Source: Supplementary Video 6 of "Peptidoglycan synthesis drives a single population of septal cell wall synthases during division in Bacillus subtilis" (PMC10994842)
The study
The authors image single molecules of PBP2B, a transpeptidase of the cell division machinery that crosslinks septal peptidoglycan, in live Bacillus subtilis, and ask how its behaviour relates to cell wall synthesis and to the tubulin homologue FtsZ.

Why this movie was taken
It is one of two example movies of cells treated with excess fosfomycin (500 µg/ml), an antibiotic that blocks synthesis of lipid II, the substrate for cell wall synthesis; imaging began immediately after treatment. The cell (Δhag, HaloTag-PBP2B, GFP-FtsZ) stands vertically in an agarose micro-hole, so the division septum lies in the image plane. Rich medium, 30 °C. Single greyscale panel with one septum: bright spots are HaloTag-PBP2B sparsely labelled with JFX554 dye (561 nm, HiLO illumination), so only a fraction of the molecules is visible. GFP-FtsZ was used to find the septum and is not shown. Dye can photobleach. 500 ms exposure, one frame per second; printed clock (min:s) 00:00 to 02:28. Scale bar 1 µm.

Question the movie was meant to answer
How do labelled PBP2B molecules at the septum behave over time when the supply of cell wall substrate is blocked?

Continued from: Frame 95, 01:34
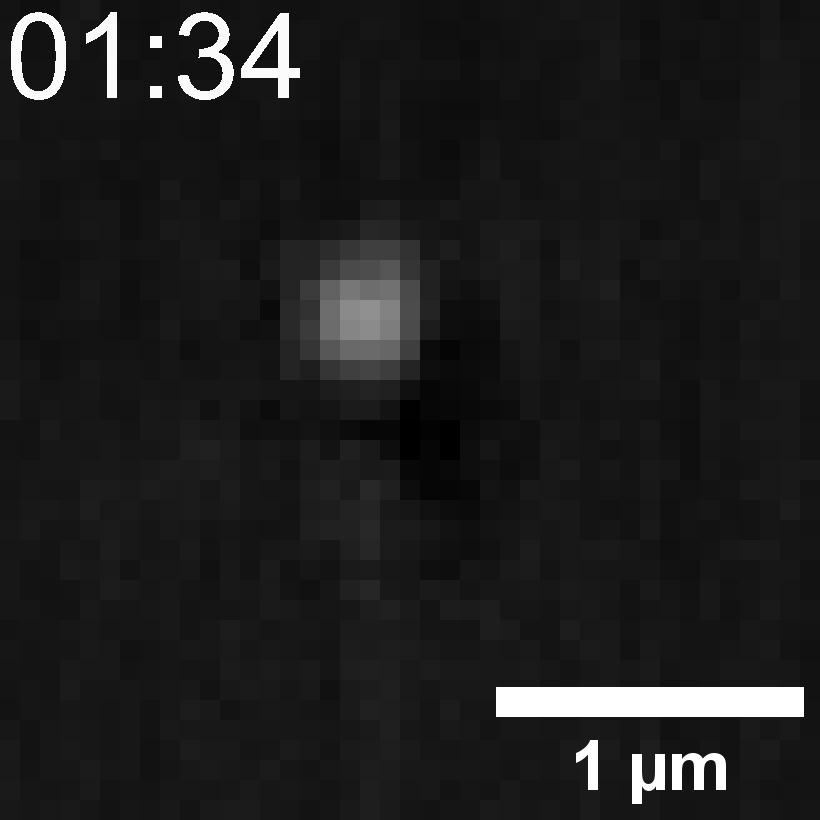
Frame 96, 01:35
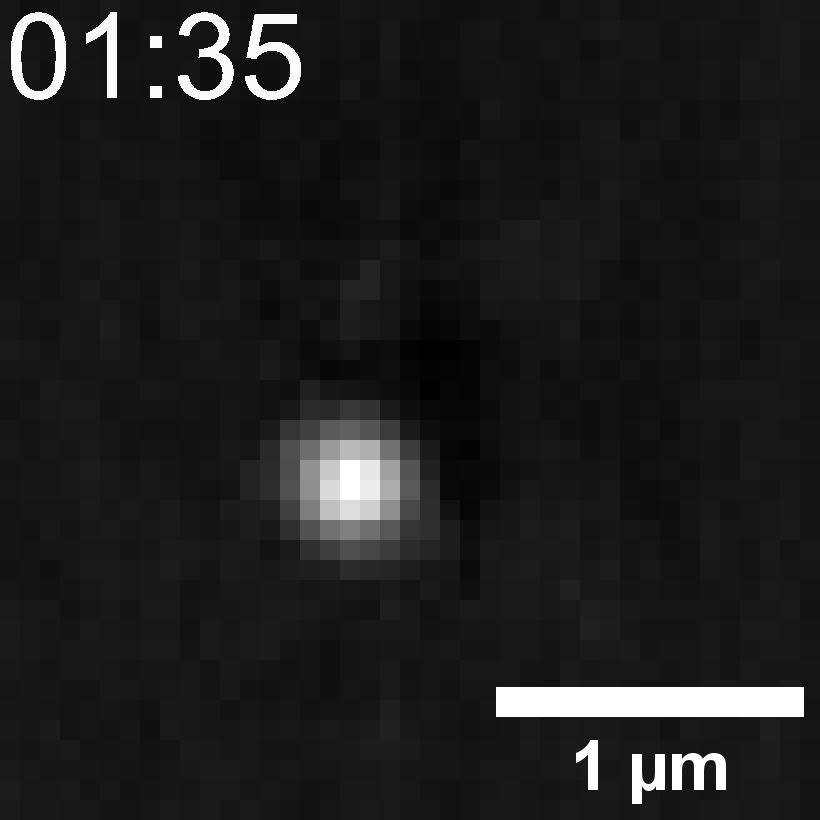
PBP2B leaves the site it had held for about 95 s, and within one second a labelled molecule appears elsewhere on the septum. The old site is nearly empty at 01:35, and a single, much brighter focus sits roughly 0.55 µm away, close to where another focus was lost at 00:15. That is far beyond the 15 nm or so expected from synthesis in one second, and over ten times faster than FtsZ treadmilling as reported elsewhere, so this is not a resumption of directional travel.

Probably the molecule unbound, diffused in the membrane and was recaptured; its dimming at 01:34, with the weak signal already at the new site, would fit the exchange happening around the end of that exposure. Smoothing between frames could also leave such a trace, because similar ones flank other sudden losses here. Alternatively, the molecule was lost or bleached just as another labelled molecule bound or its dye recovered. The close timing favours one molecule hopping, whereas the brightness jump leaves a different one possible. A sudden movement of the whole cell is unlikely, because the dark centre is not displaced along with the focus and the new focus lies near the same ring as the earlier ones. Either way, blocked supply need not prevent binding, if lipid II is depleted.

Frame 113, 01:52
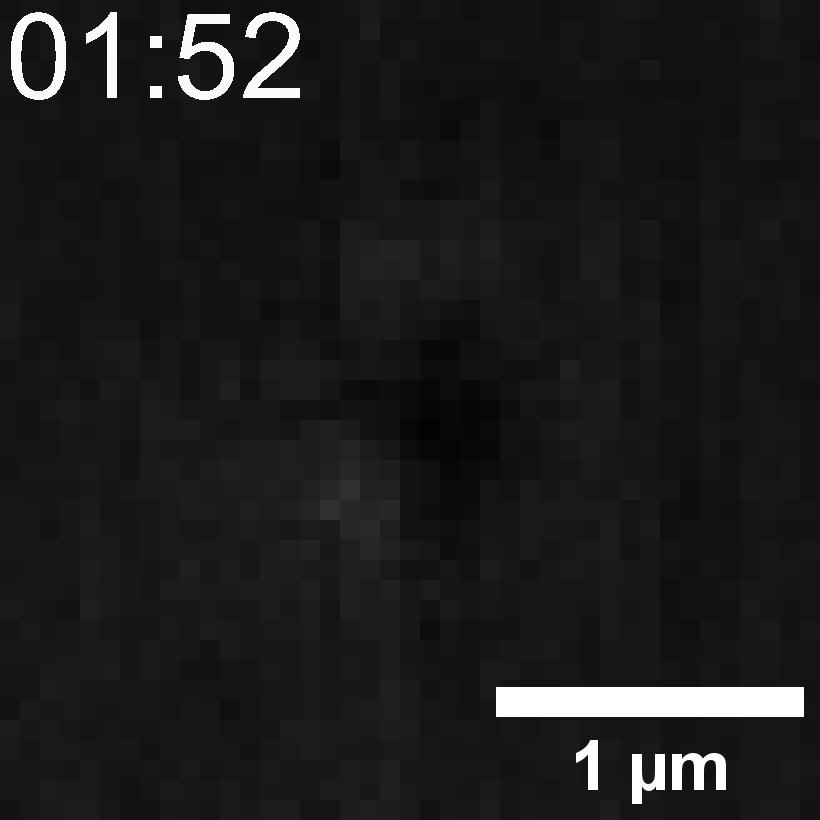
The PBP2B that appeared at the new septal site stays bound there for about 16 s without advancing, then its signal is lost in place. From 01:35 to 01:51 its centre keeps within about 20 nm, where synthesis at reported speeds would have given roughly 240 nm and FtsZ treadmilling more. This matters because it is a second site: whether the same molecule was recaptured or another arrived, PBP2B stalled again. That makes one defective or trapped complex a poorer explanation and a septum-wide lack of lipid II a better one, though still unproven.

The focus stays bright until 01:47, dims at 01:48 and 01:49, recovers almost fully at 01:50, falls again at 01:51 and is almost gone by 01:52. The recovery shows that the first dimming was flicker, not one of two labelled molecules being permanently lost. The final loss takes one to two seconds, and bleaching or unbinding would look alike. The faint remnant at the site is too weak to identify as bound PBP2B, and no other clear focus is visible. A faint haze lies beyond the far side of the septum, and was already there before the loss, so it cannot be the same molecule released; it may be other labelled PBP2B diffusing in the membrane.

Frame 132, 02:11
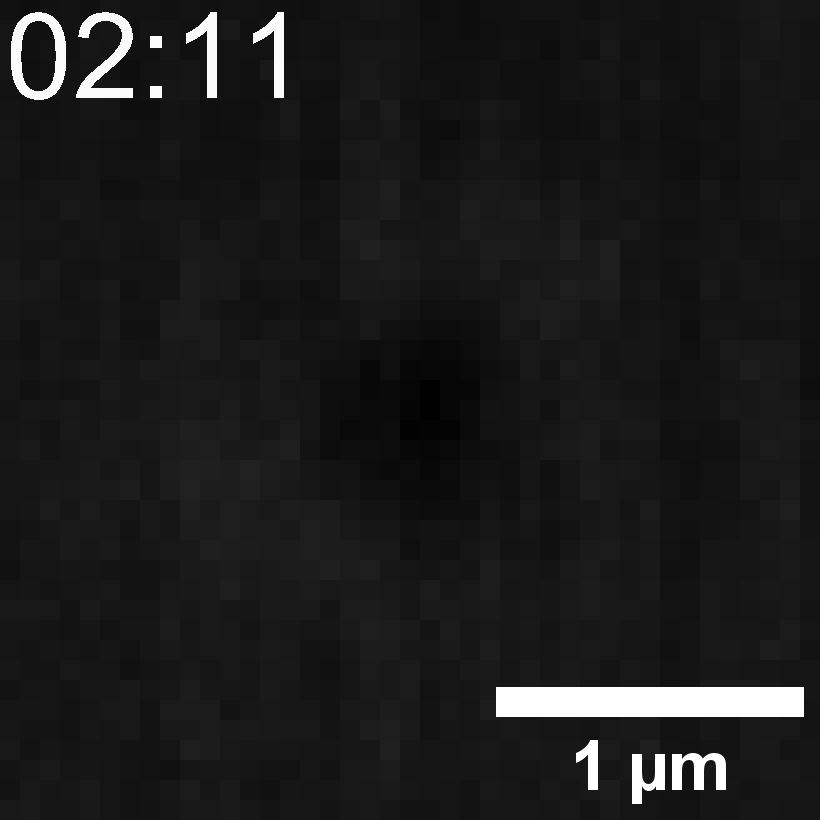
The septum now has no visibly bound labelled PBP2B. The faint remnant at the second site is gone by 01:53, and through 02:11 no focus clearly stands out there, at the earlier sites or elsewhere. Faint, spread-out patches do come and go: between 01:53 and 01:57 they shift from one side of the septum to the other, mostly just outside the ring where the bound foci sat, and they return briefly at 02:08 and 02:09. They hold no more than about a tenth of the light of a bound focus and last a second or two in any place. Labelled PBP2B diffusing in the membrane around the septum would look like this, smeared by the exposure, though weak out-of-focus signal is also possible. None of the patches is binding or directional movement.

The lack of bound foci probably reflects the few fluorescent molecules left, by bleaching or by release into the membrane. It does not show that the division complex has emptied, because unlabelled and bleached PBP2B could still be bound. Nor does it add to the evidence for stalling, which rests on the molecules followed until 01:51. The lack of visible rebinding suggests that arrivals of labelled PBP2B are rare here, though whether lipid II shortage reduces recruitment cannot be judged.

The central dark patch persists without bright foci, so overshoot beside a focus cannot be its only cause; an open septal centre remains possible.

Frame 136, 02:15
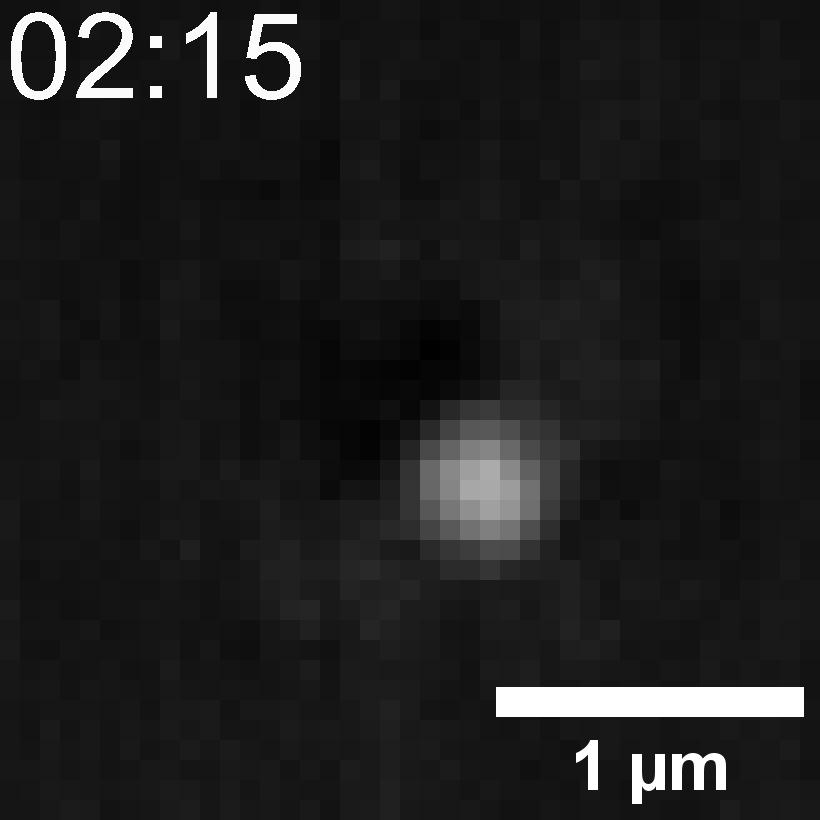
A labelled PBP2B molecule becomes visible at the edge of the septum's dark centre after more than two minutes in fosfomycin, and stays there. The site is at background at 02:11 and carries a weak trace at 02:12. By 02:13 it holds a compact focus, which brightens slightly by 02:15. No focus approaches along the septum, so the molecule probably diffused in the membrane, too fast to see as a focus, and was captured by the division complex; the trace could be arrival late in an exposure, or smoothing between frames. A molecule already bound there whose dye recovered from a dark state would look the same, and the site is close to one that lost its focus by 00:23.

If this is capture, PBP2B can still be recruited when lipid II is probably scarce. The centre wanders by less than about 10 nm over two seconds, when reported synthesis speeds would give about 30 nm, so it is too early to call this molecule stalled. The earlier suggestion that few fluorescent molecules remained still stands, but at least one was left.

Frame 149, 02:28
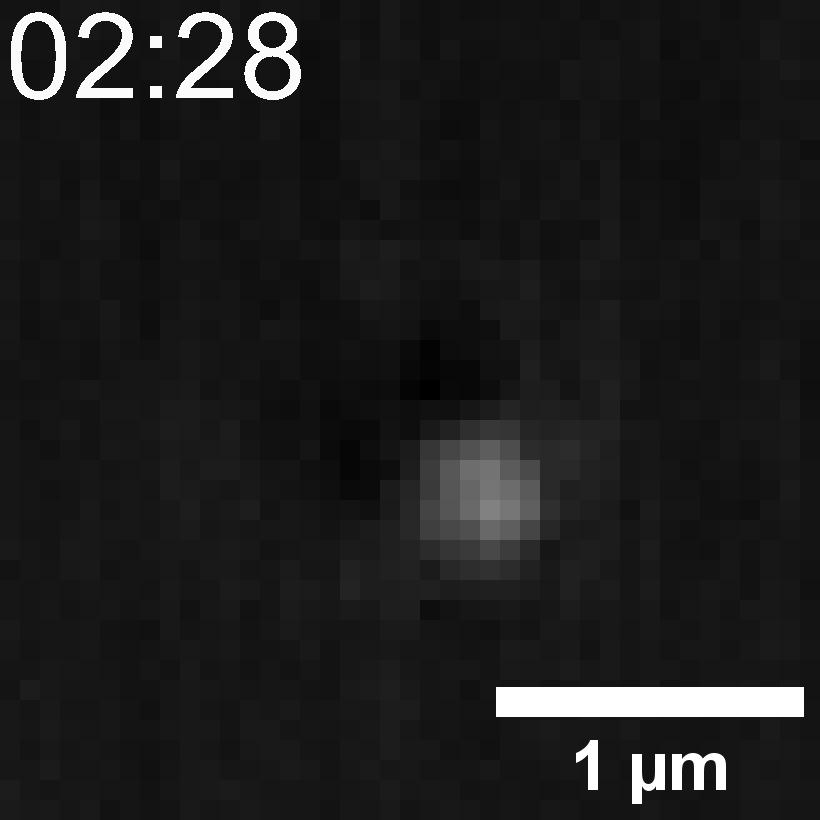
The PBP2B molecule that appeared at 02:13 stays bound to the septum without advancing, so it can now be called probably stalled. Its centre ends roughly 30 nm from its 02:15 position. That small shift is reached by 02:22 and does not continue, whereas synthesis at reported speeds would give about 200 nm in 13 s and FtsZ treadmilling more. Its signal flares at 02:24 and falls to about half of that by 02:28, but the focus is still there when the movie ends, so this may be dye flicker or the start of bleaching or unbinding.

Whether newly captured or newly fluorescent, this PBP2B behaves like those followed earlier: it holds its place in the division complex. Repeated stalling through more than two minutes fits synthesis powering the motion and lipid II shortage halting it. Because FtsZ is not shown, continued treadmilling cannot be confirmed, and tying the arrest to fosfomycin needs enough untreated cells to know how often PBP2B is still without the drug.

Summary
*B. subtilis* builds its septum with a membrane-bound machine. FtsZ filaments treadmill and organise the site, FtsW polymerises lipid II into glycan strands, and PBP2B crosslinks them into the wall. Fosfomycin blocks lipid II production, so the enzymes should run short of substrate.

At 00:00, four labelled PBP2B foci, including a close pair, sit around the septum, which is about 0.7 µm across. None advances steadily around it. Three vanish in place by 00:15, 00:23 and 00:45, through bleaching or unbinding. The fourth holds its site for about 95 s, making only small back-and-forth shifts (one of 55 to 70 nm around 00:52) and a net move of about 50 nm; its signal briefly doubles at 01:18–01:19. At 01:35 that site is empty and a focus appears about 0.55 µm away, probably a hop by unbinding and recapture, or else a different molecule. It too stays put until 01:51 and is lost by 01:52. No bound focus is visible from 01:53 to 02:11, although faint, spread patches that may be freely diffusing PBP2B come and go around the septum. Another focus appears by 02:13 and remains nearly stationary to 02:28.

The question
Labelled PBP2B stays bound at fixed septal sites for about 15 to 95 s and does not move directionally in any sustained way. The only large displacement, at 01:35, is too fast for synthesis or treadmilling. The longest track is the strongest evidence (00:00 to 01:34): reported synthesis speeds would have carried that molecule about 1.3 µm, and treadmilling, at about 27 nm/s in dividing *B. subtilis* (PMC8079713), further. The foci at 01:35–01:51 and 02:13–02:28 repeat the behaviour.

The authors' companion movies help. In an untreated cell (Supplementary Video 1), one PBP2B focus travels around the septum for more than two minutes, mostly at 10 to 18 nm/s and with reversals. In the other fosfomycin cell (Supplementary Video 5), the two foci followed, one of them for over 100 s, shift by only a few nm/s at most, about what position error gives. Loss of sustained motion therefore fits motion powered by synthesis. But the same untreated septum also carries a second focus that barely travels for over 100 s, so one still molecule is weak evidence, and the case rests on none of them moving. Attributing this to lipid II loss needs many cells, and separating it from treadmilling needs FtsZ imaged in the same cells.

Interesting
1. PBP2B is already still in the first 7 to 23 s. Usable lipid II may run out very quickly, or these molecules may have been immobile beforehand, as one is in the untreated cell. The stillness is fairly certain, its cause is not. Imaging the same septum before and during drug perfusion, with lipid II measured over time, would test this.

2. The foci at 01:35 and 02:13 lie within about 0.07 µm of the two sites that lost their foci by 00:15 and 00:23. Vacant division complexes may recapture PBP2B, or bound molecules with dark dye may have recovered. Confidence is low to moderate: two such matches are not very likely by chance even on so small a septum, but there are only two. Mapping many arrivals against a labelled FtsW, and repeating in fixed cells to measure dye recovery, would help.

3. PBP2B may release and rebind within a second when substrate is probably scarce (01:34 to 01:35), so binding may not require active synthesis. Confidence is moderate for one molecule hopping. Faster imaging with two dye colours, comparing lifetimes at several laser powers, would separate hopping from exchange and unbinding from bleaching.

